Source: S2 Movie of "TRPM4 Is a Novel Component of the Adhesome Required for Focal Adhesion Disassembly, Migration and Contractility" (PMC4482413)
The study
The authors reduce or block TRPM4, a calcium-activated channel that conducts monovalent cations, in mouse embryonic fibroblasts (MEFs) and other models, and test what this does to focal adhesions (the contacts between cell and matrix), cell signalling, migration and wound closure.

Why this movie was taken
It is the knockdown half of a pair; the other movie shows cells with a scrambled control shRNA. MEFs were cotransfected with an shRNA against TRPM4 and with EGFP-Paxillin, a fluorescent focal adhesion protein, shown here in greyscale as a single panel. About two days later they were replated on fibronectin-coated coverslips, deprived of serum for 16 h, then stimulated with 5% serum in HBSS. Live-cell time-lapse, one image per minute for 30 min (30 frames); no clock is printed, and the exact delay between serum addition and the first frame is not stated. Scale bar 10 µm.

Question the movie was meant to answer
How do the paxillin-labelled adhesions of TRPM4-knockdown cells behave over time after serum stimulation?

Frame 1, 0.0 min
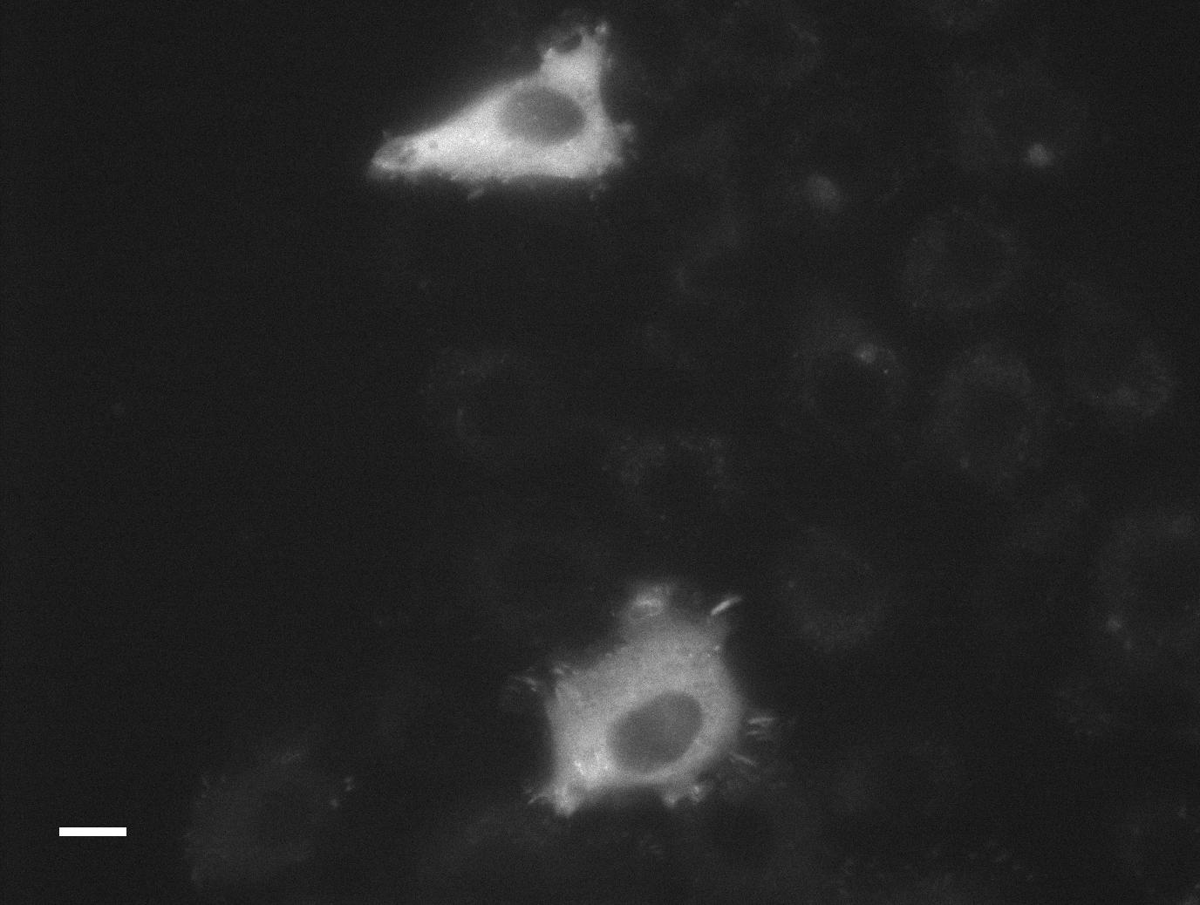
These fibroblasts hold onto fibronectin through integrins, whose cytoplasmic tails gather paxillin, FAK, talin and vinculin into focal adhesions coupled to contractile actin. Paxillin exchanges between a cytosolic pool and these contacts. In migrating fibroblasts, Rac-driven protrusion starts small adhesions, tension matures some of them, and others disassemble so the cell can advance. Serum normally restarts this cycle in starved cells through growth factors and lipids acting on Rac, Rho, FAK and calcium. TRPM4 opens when calcium rises and admits mainly sodium; the resulting depolarization can limit further calcium entry, so its loss could plausibly alter adhesion turnover. The movie tests whether adhesions still remodel with TRPM4 reduced, although the knockdown itself is not visible here.

Two cells express EGFP-Paxillin strongly. Much of it is cytosolic, filling the thick cell body and sparing most of the nucleus, and this haze may hide adhesions beneath. The lower cell is compact and polygonal, anchored by roughly radial streaks at its corners and edges, the longest about 5 µm, as expected for contacts under tension. The upper cell is wedge-shaped, with small contacts along its ragged margins. Neither has an obvious broad lamella. The dim neighbours probably express little or no EGFP-Paxillin. A single frame cannot show turnover.

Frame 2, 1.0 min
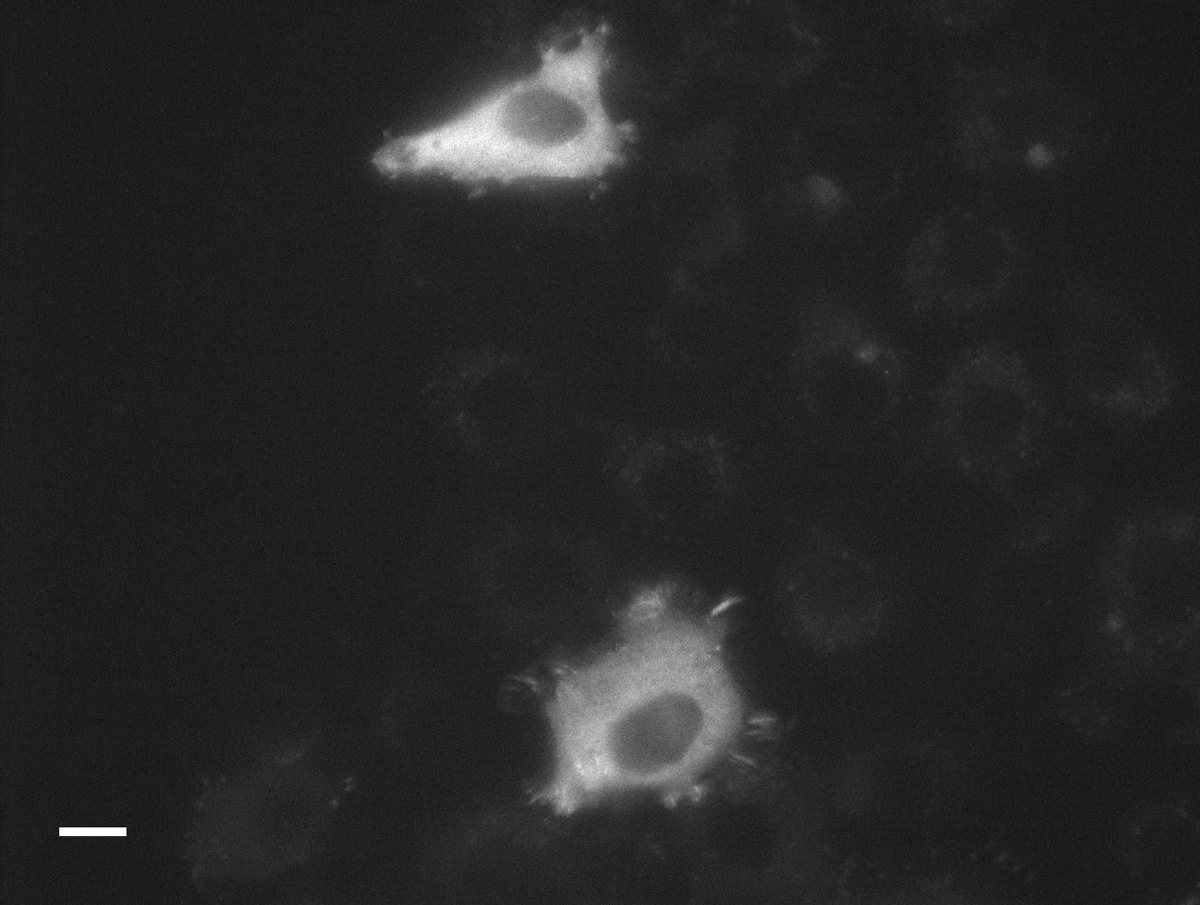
Both cells keep the same adhesions through this first minute, but the upper cell's tapered tip is already changing. The diffuse paxillin haze that skirts the underside of the tip shrinks, and the margin there draws in by about 0.3 µm, while the contacts around it stay in place. Membrane lifting off or pulling in between anchors would look like this, as would a thick edge coming into better focus. The lower cell's long streaks do not move. Its adhesions and the general background both brighten a little, so this early gain is not good evidence of paxillin recruitment.

The persistence of the streaks is not yet evidence of a TRPM4 effect. Adhesion proteins exchange with the cytoplasm within seconds to minutes [PMC3358283], so a streak can look fixed while its molecules turn over. Whole mature adhesions usually take many minutes to assemble or dissolve, whereas small nascent contacts can come and go in about a minute. No clear loss of such contacts is seen, though the bright cytosolic pool could hide them near the cell body.

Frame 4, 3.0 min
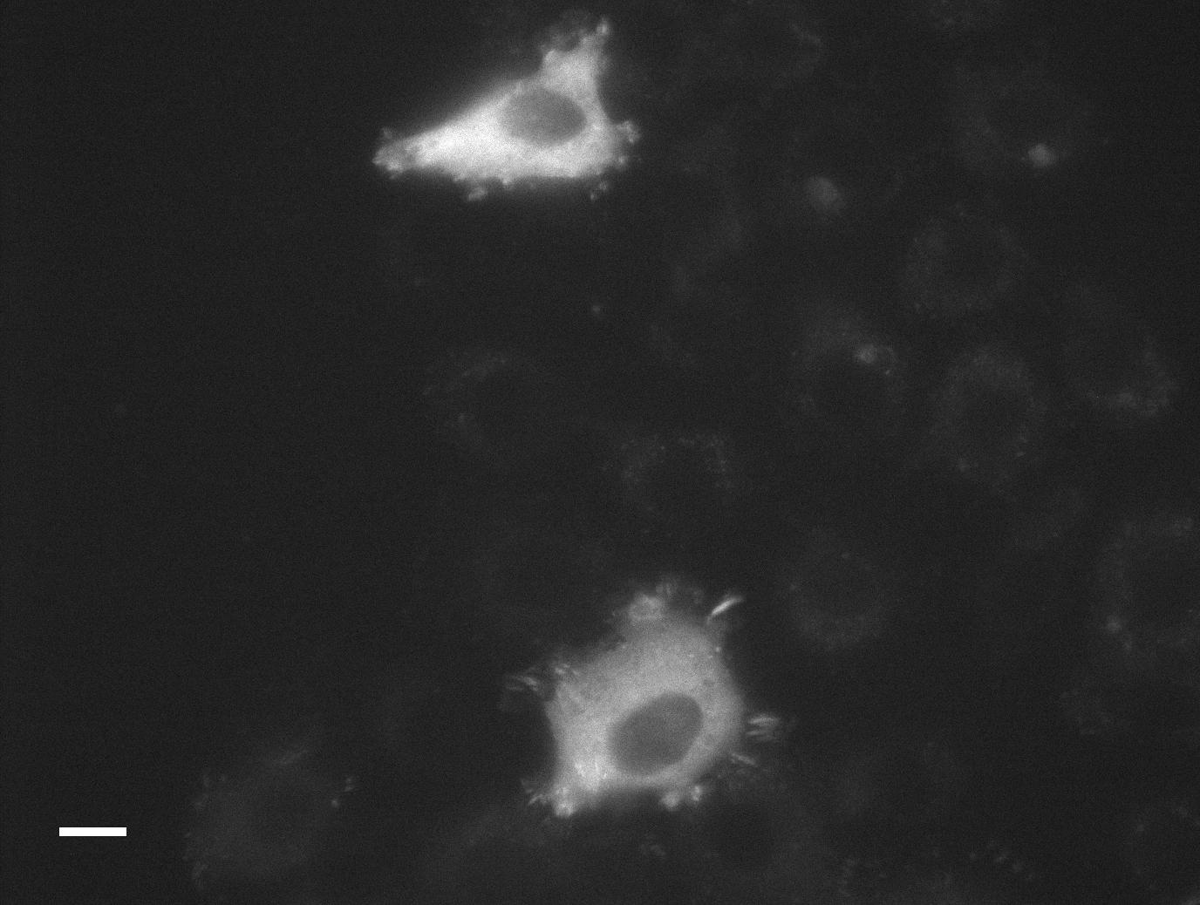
The upper cell is loading paxillin into small contacts it already has. Along its underside and at the blunt corner near the nucleus, several puncta gain roughly a quarter to a full doubling of contrast in two minutes, and one on the upper rim of the tapered tip does the same. Puncta in the weakly expressing neighbours gain less or nothing, so a field-wide focus change cannot explain it all; early growth of these adhesions is likely, helped by haze thinning around them. Cytoplasm continues to leave the underside of the tip.

The lower cell keeps its long streaks at the same corners, with no sliding or splitting, so they probably still carry actomyosin tension. At its top, just beyond the bright fold, a row of short parallel streaks can now be told apart, either newly formed or emerging from the fold's glow. Its concave upper flank bulges out by nearly 1 µm between fixed contacts. Serum can provoke edge activity within minutes in responsive fibroblasts, so this may be the start of that response, but neither cell moves and none of this can be tied to TRPM4 loss.

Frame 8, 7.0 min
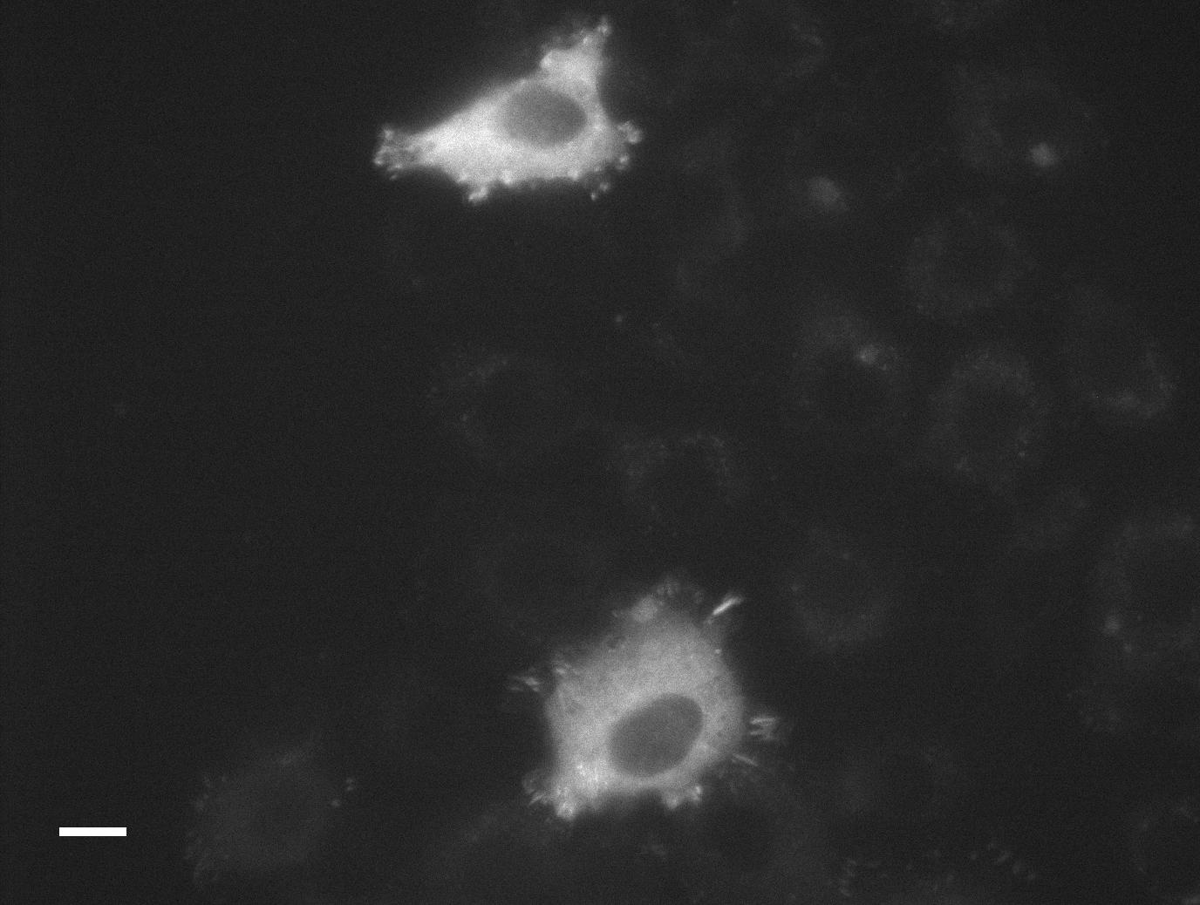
The upper cell strengthens its small contacts while cytoplasm thins or draws back from its tapered tip. The paxillin haze at the neck of the tip is down by nearly a third since the start and puncta emerge around a slightly fanned rim, yet the outer limit does not move. Along the underside the margin becomes scalloped, hanging between contacts that hold. Many of these contacts have doubled or tripled their contrast since the first minute, including puncta near the blunt corner that lie outside the haze, whereas puncta in weak neighbours change little. Paxillin recruitment is therefore likely, and contraction against integrin anchors could drive both the recruitment and the scalloping; a slight focus drift may add to it.

In the lower cell, a loop-like fold at the upper corner loses its shape, probably a ruffle settling. The row of short parallel streaks just beyond it persists, and the cluster on the nearby flank gains an extra fine streak. Its long streaks neither slide nor dissolve, so mature adhesions remain stable while small ones are added beside them. Neither cell translocates.

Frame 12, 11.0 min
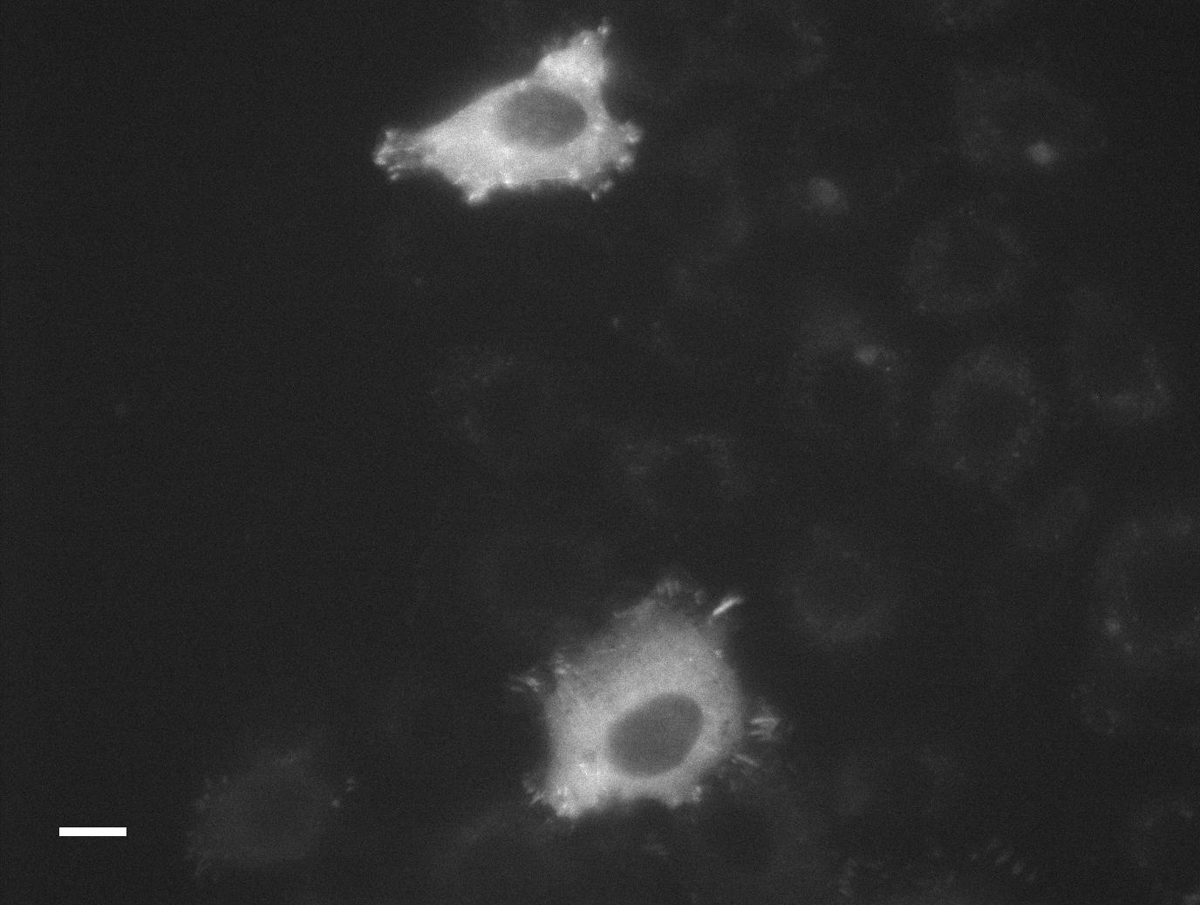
The upper cell shifts its bulk away from the tapered tip and toward its apex while the integrin anchors stay put. The haze at the neck of the tip falls further, leaving darker gaps behind rim puncta that neither retreat nor advance. Over the same minutes paxillin-containing cytoplasm brightens in the apex, and the notch in the margin there fills until the upper flank is nearly straight. Contraction at the tip could push cytoplasm toward the apex, or a ruffle could simply spread across the notch; without an actin marker I cannot tell. The small contacts along the underside and blunt corner persist or gain slightly.

In the lower cell, the bright fold near the upper corner has largely faded into the thin margin, which supports a settling ruffle. The long streak beside it and the flank clusters hold their positions. A pair of compact contacts on the lower margin loses about a quarter of its contrast as cytoplasm fills in around it, which could be partial disassembly or only masking. Beside the nucleus a small round paxillin-free spot appears at about 9 min, probably a vacuole or macropinosome. No long adhesion dissolves or slides.

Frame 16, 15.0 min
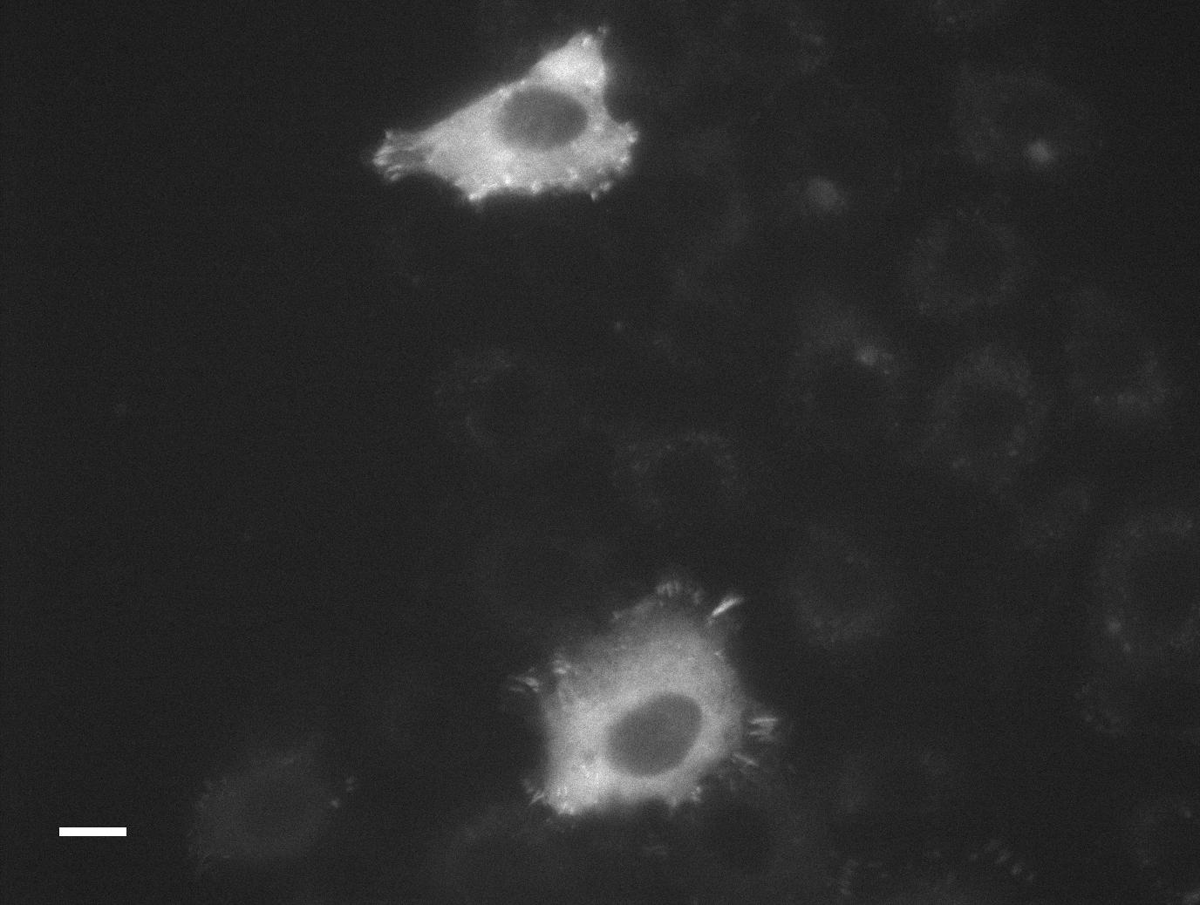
Both cells keep their contacts while thin margin fills the spaces between them. The upper cell's underside bulges outward by nearly 1 µm between anchors, with puncta standing along it, so protrusion is taking place without the anchors themselves moving. Its concave flank between apex and blunt corner begins to fill in the same way. The thinned tip now shows fine paxillin-rich strands running from the cell body to its rim puncta. These are probably adhesions elongating along contractile actin bundles, or folds left as the cytoplasm thins; without an actin marker I cannot separate the two.

In the lower cell, the short parallel streaks at the top corner, present for about 10 min, become a little more distinct, and small puncta on the upper flank gain contrast. They lie beyond the old fold rather than under it, so modest maturation at the thin edge is more likely than simple uncovering, although the fading margin helps them stand out. The lower margin also creeps outward. The long streak and side clusters stay put, so local reinforcement and slight spreading proceed with no clear disassembly of long adhesions and no migration.

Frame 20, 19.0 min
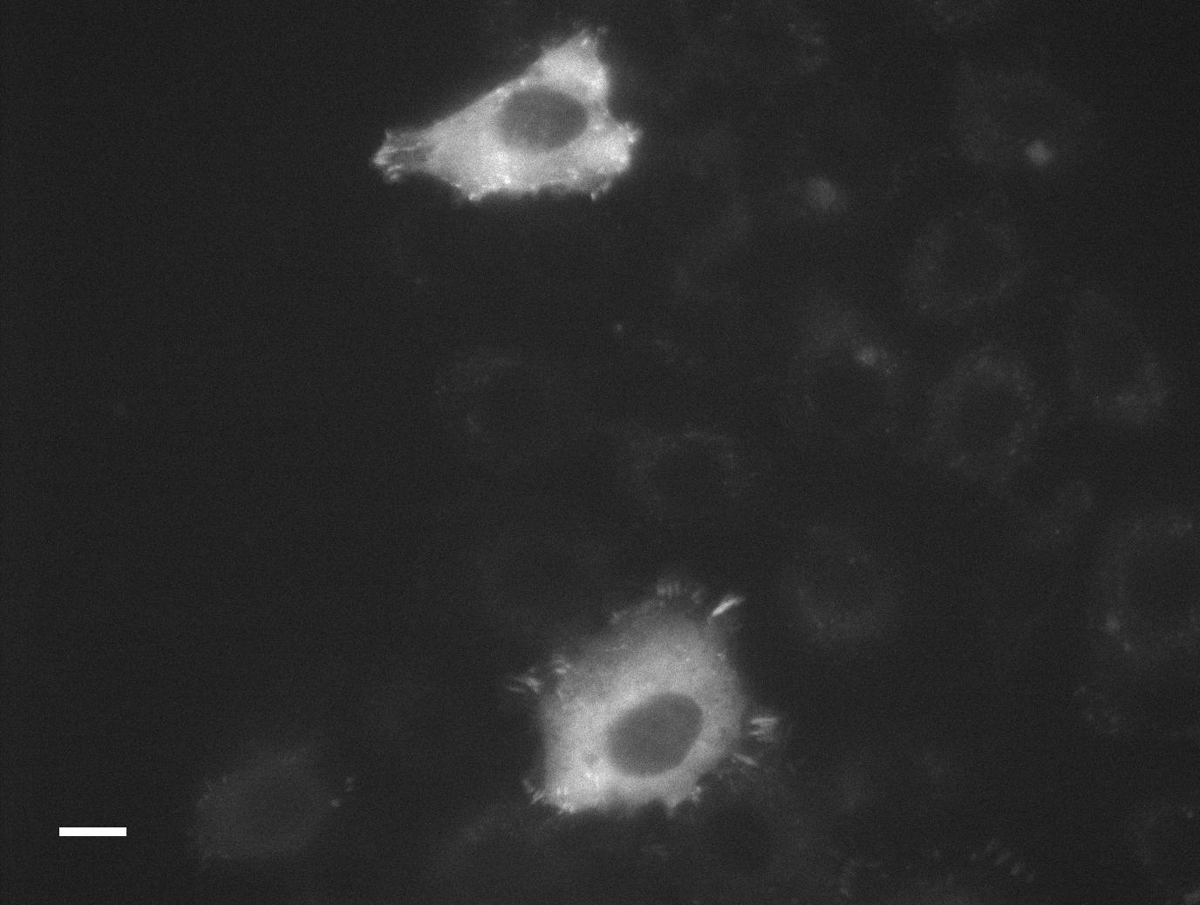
Paxillin-rich cytoplasm swells into the upper cell's blunt corner near the nucleus, the strongest change of this interval. From about 15 to 19 min the space between the contacts there brightens by roughly a third, and the concave flank leading up to the apex pushes out by about half a micron. A thick ruffle or a local bulge of cytoplasm would do this; the contacts at the corner stay in place, so it is not retraction. The apical corner dims at the same time, so cytoplasm may be passing from one corner to the other, though the frames do not show flow. In the tapered tip, the strands and rim puncta persist without advance or retreat. Along the underside, some puncta lose a little contrast and the edge between them looks smoother, which could be slight paxillin loss or rising haze.

The lower cell's long streak, top-corner contacts and flank clusters neither slide nor dissolve, while its lower margin continues to fill out slowly. Mature adhesions under probable actomyosin tension thus outlast 19 min of imaging, which fits slow turnover; the cell gains area without migrating.

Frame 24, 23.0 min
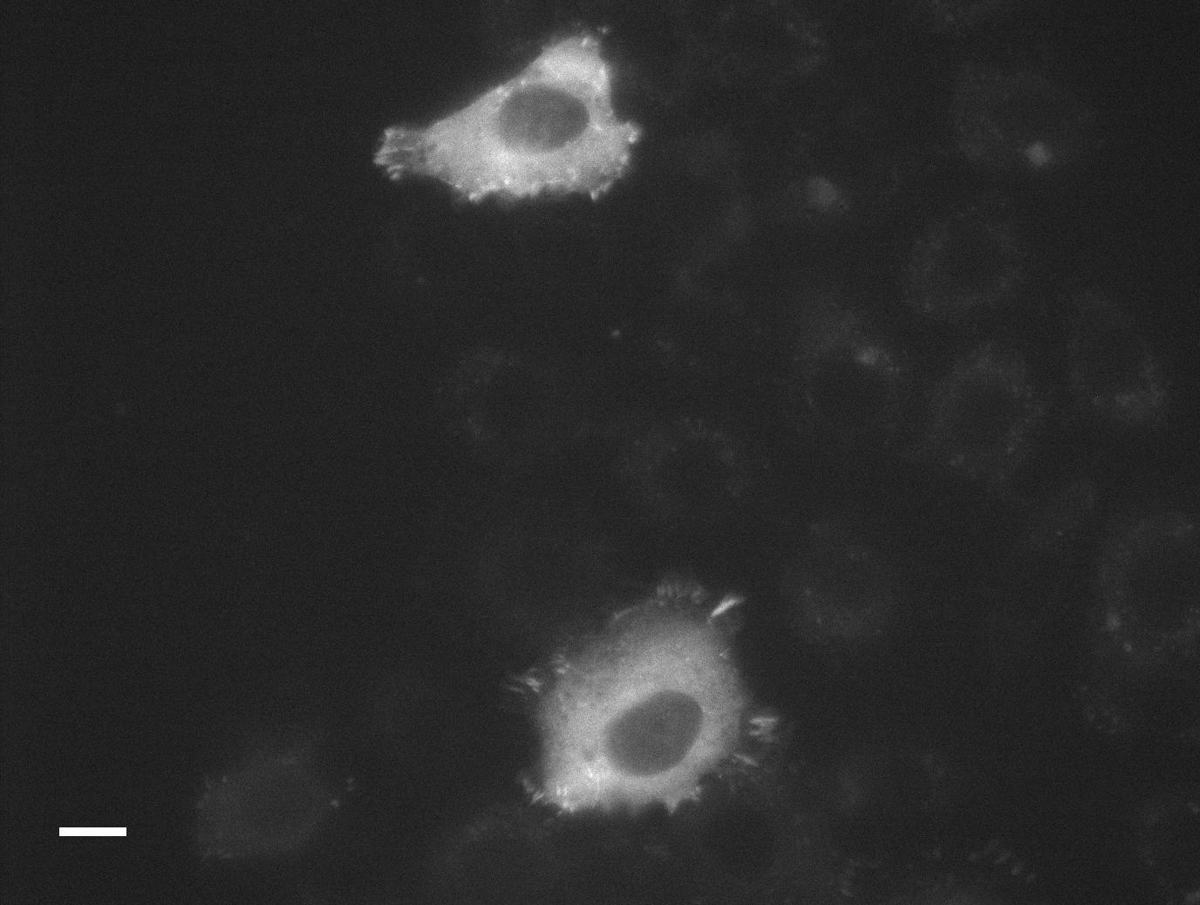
The upper cell's blunt corner settles again while thin membrane begins to push out beneath its underside. The bright swelling at the corner fades back to its earlier level by 23 min, leaving the same contacts behind, as expected of a transient ruffle or bulge. From about 20 min a faint paxillin-containing veil spreads past the middle of the underside, and a second lobe starts beside the large contact nearest the tapered end. The firmer margin behind the veil is scalloped and puncta stand out between the notches, so the anchors hold while small lamellipodia, probably driven by Rac and branched actin, extend between them. No new row of adhesions marks the veil.

In the thinned tip, the strands, rim puncta and dark gaps persist, and the cytoplasm lost from the neck has not returned. The lower cell's long streak, top-corner contacts and flank clusters remain fixed, while its lower edge shows small pointed projections. Edge activity therefore continues without replacement of mature adhesions or cell translocation, which argues against a wholly inert cell but does not isolate the effect of TRPM4 loss.

